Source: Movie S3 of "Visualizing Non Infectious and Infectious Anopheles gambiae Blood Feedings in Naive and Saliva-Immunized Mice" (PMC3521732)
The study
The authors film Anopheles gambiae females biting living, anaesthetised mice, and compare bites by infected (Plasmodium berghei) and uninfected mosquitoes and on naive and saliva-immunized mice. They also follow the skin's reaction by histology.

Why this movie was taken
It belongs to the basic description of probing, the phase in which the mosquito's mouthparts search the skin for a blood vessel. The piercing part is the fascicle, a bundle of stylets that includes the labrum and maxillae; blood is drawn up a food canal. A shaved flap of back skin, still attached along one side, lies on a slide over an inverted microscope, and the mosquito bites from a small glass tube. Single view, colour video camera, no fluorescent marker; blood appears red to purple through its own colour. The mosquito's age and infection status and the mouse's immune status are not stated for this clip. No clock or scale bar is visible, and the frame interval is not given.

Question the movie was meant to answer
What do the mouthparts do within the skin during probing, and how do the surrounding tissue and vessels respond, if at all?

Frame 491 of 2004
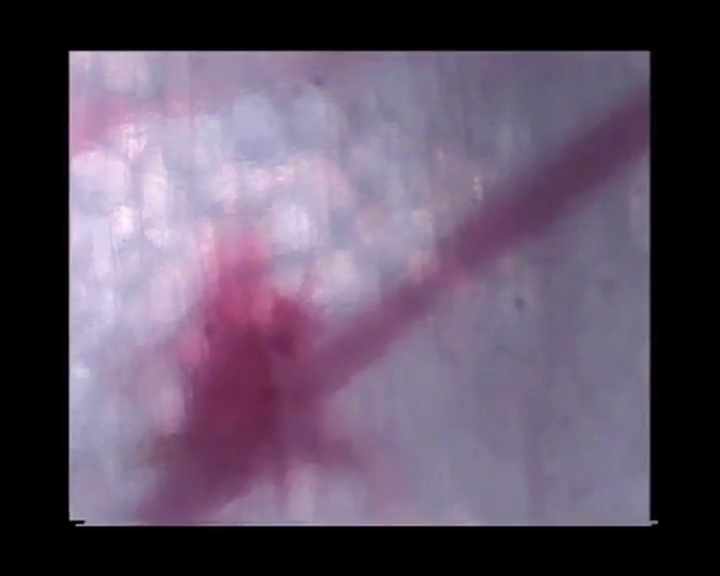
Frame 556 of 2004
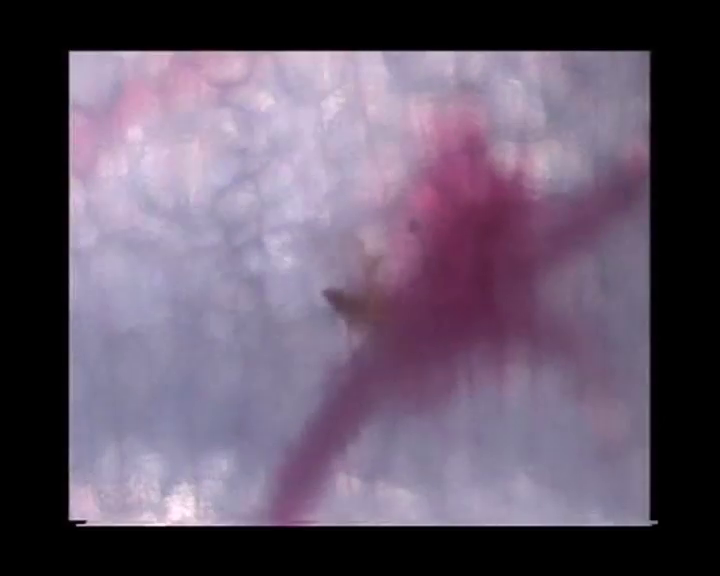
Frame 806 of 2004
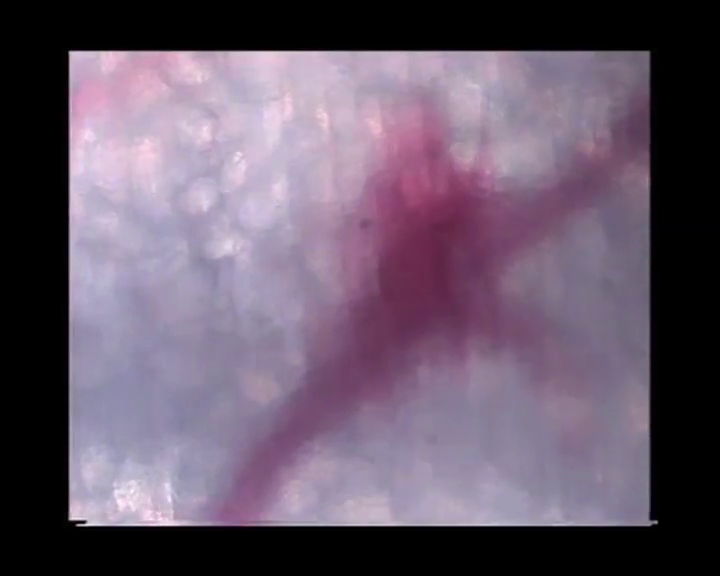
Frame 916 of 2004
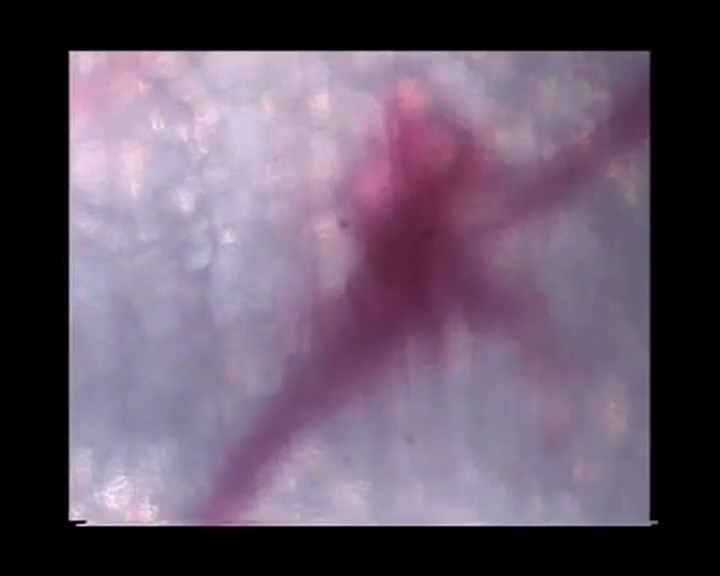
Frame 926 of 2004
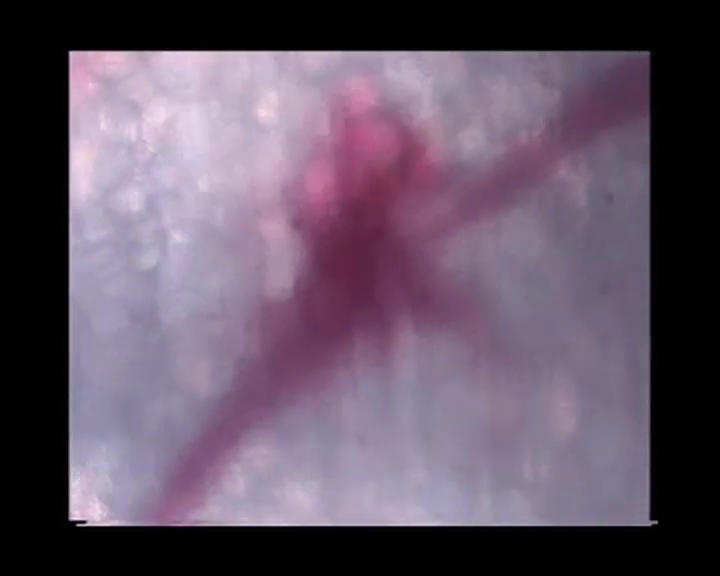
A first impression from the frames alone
The stylet bundle splays: a straight filament and a hooked filament diverge from the broad shaft around a fat cell. Seen: while the tapered shaft strokes into the fat, a thin straight filament projects at a steep angle from the same base, and another thin element curls by a pale cell with a dark arc at its end (572-686). All fade together by about 743-801. Established: the fascicle is usually described as a bundle working together. Inference: separate stylets took different paths through fat, possibly because a cell wedged between them or because they were extended independently. This could be a probing failure or a way of anchoring. The shaft later appears as a single bundle, so the separation seems reversible.

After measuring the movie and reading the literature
Mosquito needles spread apart inside mouse skin
In one probing bout a mosquito's bundle of needle-like mouthparts comes apart under mouse skin into a broad shaft and two thinner strands, something the paper already describes in other clips and pictures at this very moment.

A mosquito pierces skin with a bundle of stylets: the labrum with its food canal, two toothed maxillae, two fine mandibles and the hypopharynx (established). The first reader saw the bundle split beside the hematoma and proposed separate routes around a fat cell.

What was not tested comes first. Nothing here identifies which stylet is which, and no measurement addresses cause, anchoring or failure. The test that strands move in phase with the shaft came out negative at the scale of single strokes: step correlations for the straight strand were 0.03 and 0.10. Two shaft measures agreed at 0.84, but two filament tracers agreed only at 0.55, so weak or moderate coupling could be missed. A check gave a similar null for the hook.

The split itself is real, in one bout. An amber shaft and two thinner strands leave a common base from about frame 565 to 713. The straight strand is traced in 36 of 38 kept frames in that window and 0 of 14 outside it (30 of 38 and 0 of 14 with the stricter tracer). It grows at the start and shortens back to the fork by about 717-721. The hook grows from a stub into an arc over a pale, cell-sized body and retracts; this is by eye and contrast, since a length tracker failed. Nearby tissue marks barely move and no splice interrupts the bout. Over the whole bout strands and shaft extend and withdraw together. Fixed fibres would not do this. The strands do not all fade together: the shaft stub lasts longest.

The straight strand varied less than the shaft at 613-685, by 7 to 16 px against 21 px (standard deviation, all 19 frames). This suggests partial independence and no more; a stylet stalled in fat would do the same.

By eye, 2 of 4 other movies show clear splaying: S2 and S10. S4 probably does; S12 cannot test it. The shaft later looks single.

The paper already has the essential finding. It says a maxilla separated in S1 and the mouthparts clearly separated in S2. Figure 1D prints this very moment, strands and pale cell included, under a legend about bleeding. Figures 2 and 3 add little. Elsewhere, labrum and maxillae are modelled as sliding with maxillary anchoring, and sand fly mouthparts separate like scissors.

My reading: separated stylets, about 93%; passive deflection around fat is favoured, about 60%, by inference. The unreported remainder, one hook and an uncertain lack of stroke coupling in one bout, is small. Low interest.

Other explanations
1. Collagen, hairs or capillaries. For: strands did not move in phase with shaft strokes (step rho 0.03-0.10) and the straight one stays extended while the shaft strokes, which is half of the reader's refutation test. Against: it lengthens at the start, withdraws at the end, is found in 0 of 14 outside frames, and tissue marks stay put. About 4%.
2. Optical or compression artefact. For: soft compressed video. Against: persists across 36 of 38 kept frames and is in the printed Figure 1D. About 2%.
3. Track of blood or saliva. Against: amber colour, complete retraction. Under 1%.
4. Cause, if stylets (none tested): passive deflection or wedging 60-65%; independently driven extension about 25%; useful anchoring about 10% (a steady strand fits, but so does a stalled stylet; no force or tissue pull measured).

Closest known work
Nearest: PMC3521732 (opened; the source). Same phenomenon, species and preparation, stylets named. Left as new: only the hook and a weak sign that strand and shaft are not locked stroke by stroke, in one bout.
PMC7376018 (opened, passages): restates a model of labrum and notched maxillae reciprocating with maxillary anchoring; no splaying around cells in the passages.
PMC13568499 (opened, passages): sand fly labrum and hypopharynx occasionally separate in scissor-like movements; different insect.
PMC7535929 (opened, passages): stylet bends, extends and retracts in an artificial meal; cites Choumet 2012 and two older papers (1939, 1952, not opened) as the in-skin views.
PMC4549640 (opened, passages): stylet anatomy only.

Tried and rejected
Phase-correlation drift returned exact zeros; replaced by patch matching and a dot, whose fat patch matched poorly (about 0.44-0.87 in printed bout frames, 0.11 at 765). Ridge area around the hook has a large background. Hook path contrast partly loses the hook after 681 because it leaves the fixed path. A check failed with an error; its corrected rerun is a check. The angular hook tracker in a check saturates after the hook has gone and is rejected. The first '93 +/- 6 px' filament figure dropped one of 19 frames and is now given with it. No time unit: frame interval unknown. Stylet identity by width or teeth: not possible at this resolution.

